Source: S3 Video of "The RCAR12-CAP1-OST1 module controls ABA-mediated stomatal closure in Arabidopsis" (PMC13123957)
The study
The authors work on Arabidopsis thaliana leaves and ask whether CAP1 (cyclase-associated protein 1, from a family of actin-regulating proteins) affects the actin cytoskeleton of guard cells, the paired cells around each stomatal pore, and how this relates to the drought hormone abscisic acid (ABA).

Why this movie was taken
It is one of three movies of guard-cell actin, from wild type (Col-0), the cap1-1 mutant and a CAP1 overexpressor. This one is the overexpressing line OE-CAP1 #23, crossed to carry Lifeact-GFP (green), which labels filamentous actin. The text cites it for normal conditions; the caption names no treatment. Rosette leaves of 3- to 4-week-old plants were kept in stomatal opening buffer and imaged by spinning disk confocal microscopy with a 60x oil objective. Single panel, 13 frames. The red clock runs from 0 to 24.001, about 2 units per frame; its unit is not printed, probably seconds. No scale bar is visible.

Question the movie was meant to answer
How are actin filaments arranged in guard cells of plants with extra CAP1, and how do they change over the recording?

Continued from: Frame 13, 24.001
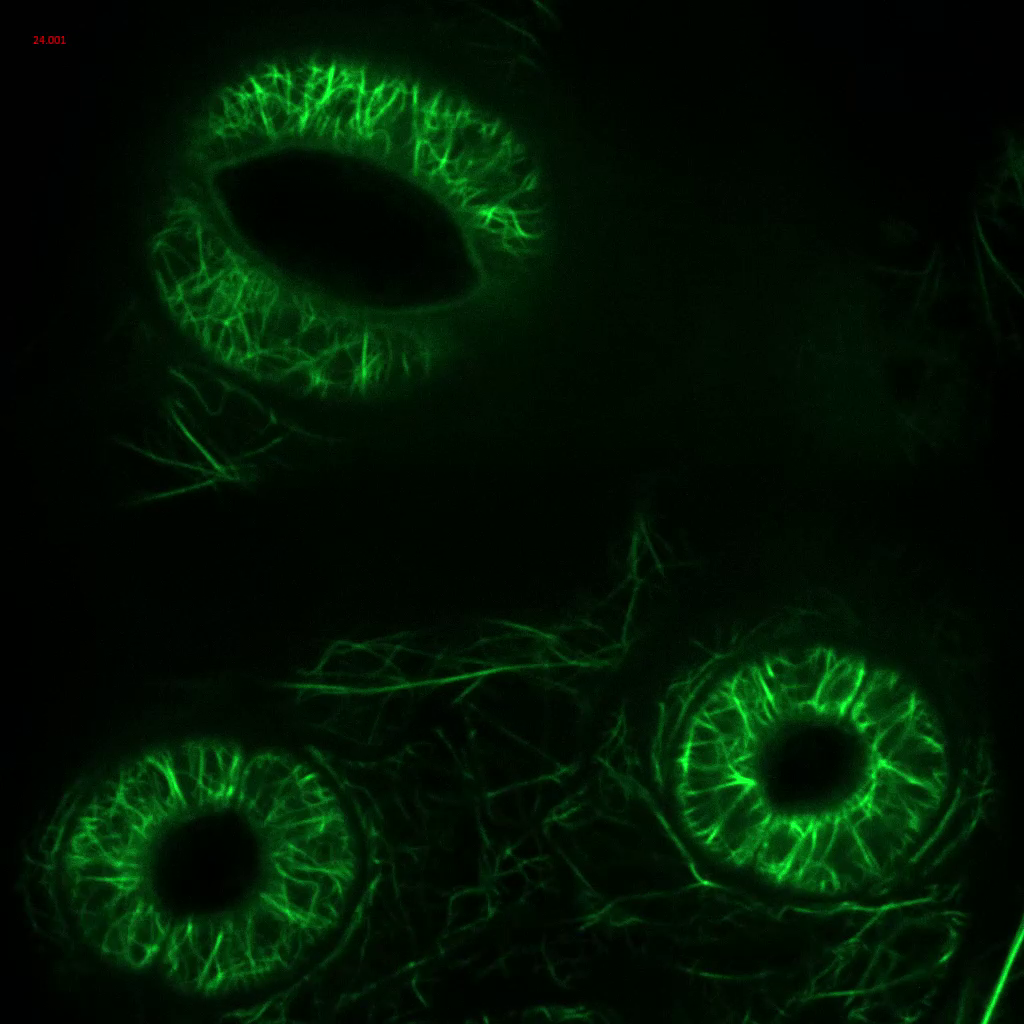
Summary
Guard cells bow apart under turgor to open the pore, and beneath their membranes lies an actin network that Lifeact-GFP reports here. From 0 to 24 clock units, the guard cells of three open stomata keep a largely radial actin framework while its individual filaments and bundles rearrange. In the more tangled guard cell of the large stoma, one lengthwise strand is mostly lost by 4, and a second straightens and then breaks into shorter curved filaments by 8. Filaments along most of this cell lie more radially by 20. A round actin ring there is present at 16, opens by 18 and is gone by 20. In the dimmer rounder stoma, a star-shaped crossing at 8 becomes a fan at 12 that dims, survives to 18 and breaks up by 20. Several thick radial bundles in the brighter stoma last longer. In a pavement cell, a straight strand bends by 8, forms a hairpin by 16, and is in separate arms by 24, probably under myosin or streaming forces. Between 20 and 22 the focus probably moves deeper, so later frames partly show another level. Pore areas stay within about 3% up to 20, so this remodelling accompanies no detectable stomatal movement.

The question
In this CAP1 overexpressor, the guard cells arrange actin mainly as radial filaments and bundles from the pore side to the outer wall, with crossings; one guard cell of the large stoma is a tangled mesh. The overall pattern persists while strands bend, split, merge or vanish within a few clock units. Compared with the other two movies, recorded at the same nominal spacing, this turnover is fast: after 10 units the fine filament pattern of each stoma keeps a correlation of 0.34 to 0.52 with itself here (0 to 20 only), against 0.70 to 0.79 in wild type and about 0.96 in cap1-1. That order fits CAP1 promoting filament turnover, as CAP proteins do with cofilin elsewhere [PMC6888645]. It is one movie per genotype, with two or three stomata each, and differences in focus, sharpness or processing could contribute, so it suggests a CAP1 effect without proving it. Filament growth and severing rates were not measured, the time unit is unprinted, and comparison across the focus shift is unsafe.

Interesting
1. The loss of lengthwise strands (0 to 8) and the more radial order by 20 in one guard cell may show how an open stoma maintains its array: in wild type, lengthwise filaments are severed more often and radial ones bundled more [PMC6600335]. I am fairly sure of the strand losses, less sure of the reordering, which is one cell and could include depth. Orientation-resolved severing rates in all three genotypes would test whether CAP1 favours this.

2. The pavement-cell strand's bending, hairpin and loss of its bend (0 to 24) could mean that motor-driven buckling promotes filament severing. The bending is clear, but the break is uncertain because the focus moved shortly before. Myosin mutants or inhibitors should reduce bending, and volumetric imaging in cofilin and CAP1 lines would test severing.

3. The actin ring at 16 may be a transient cage around a chloroplast or other organelle. I am sure of the ring, which is complete in one frame only, but unsure of its contents or whether it disassembled. Chlorophyll autofluorescence with fast z-stacks would test this.

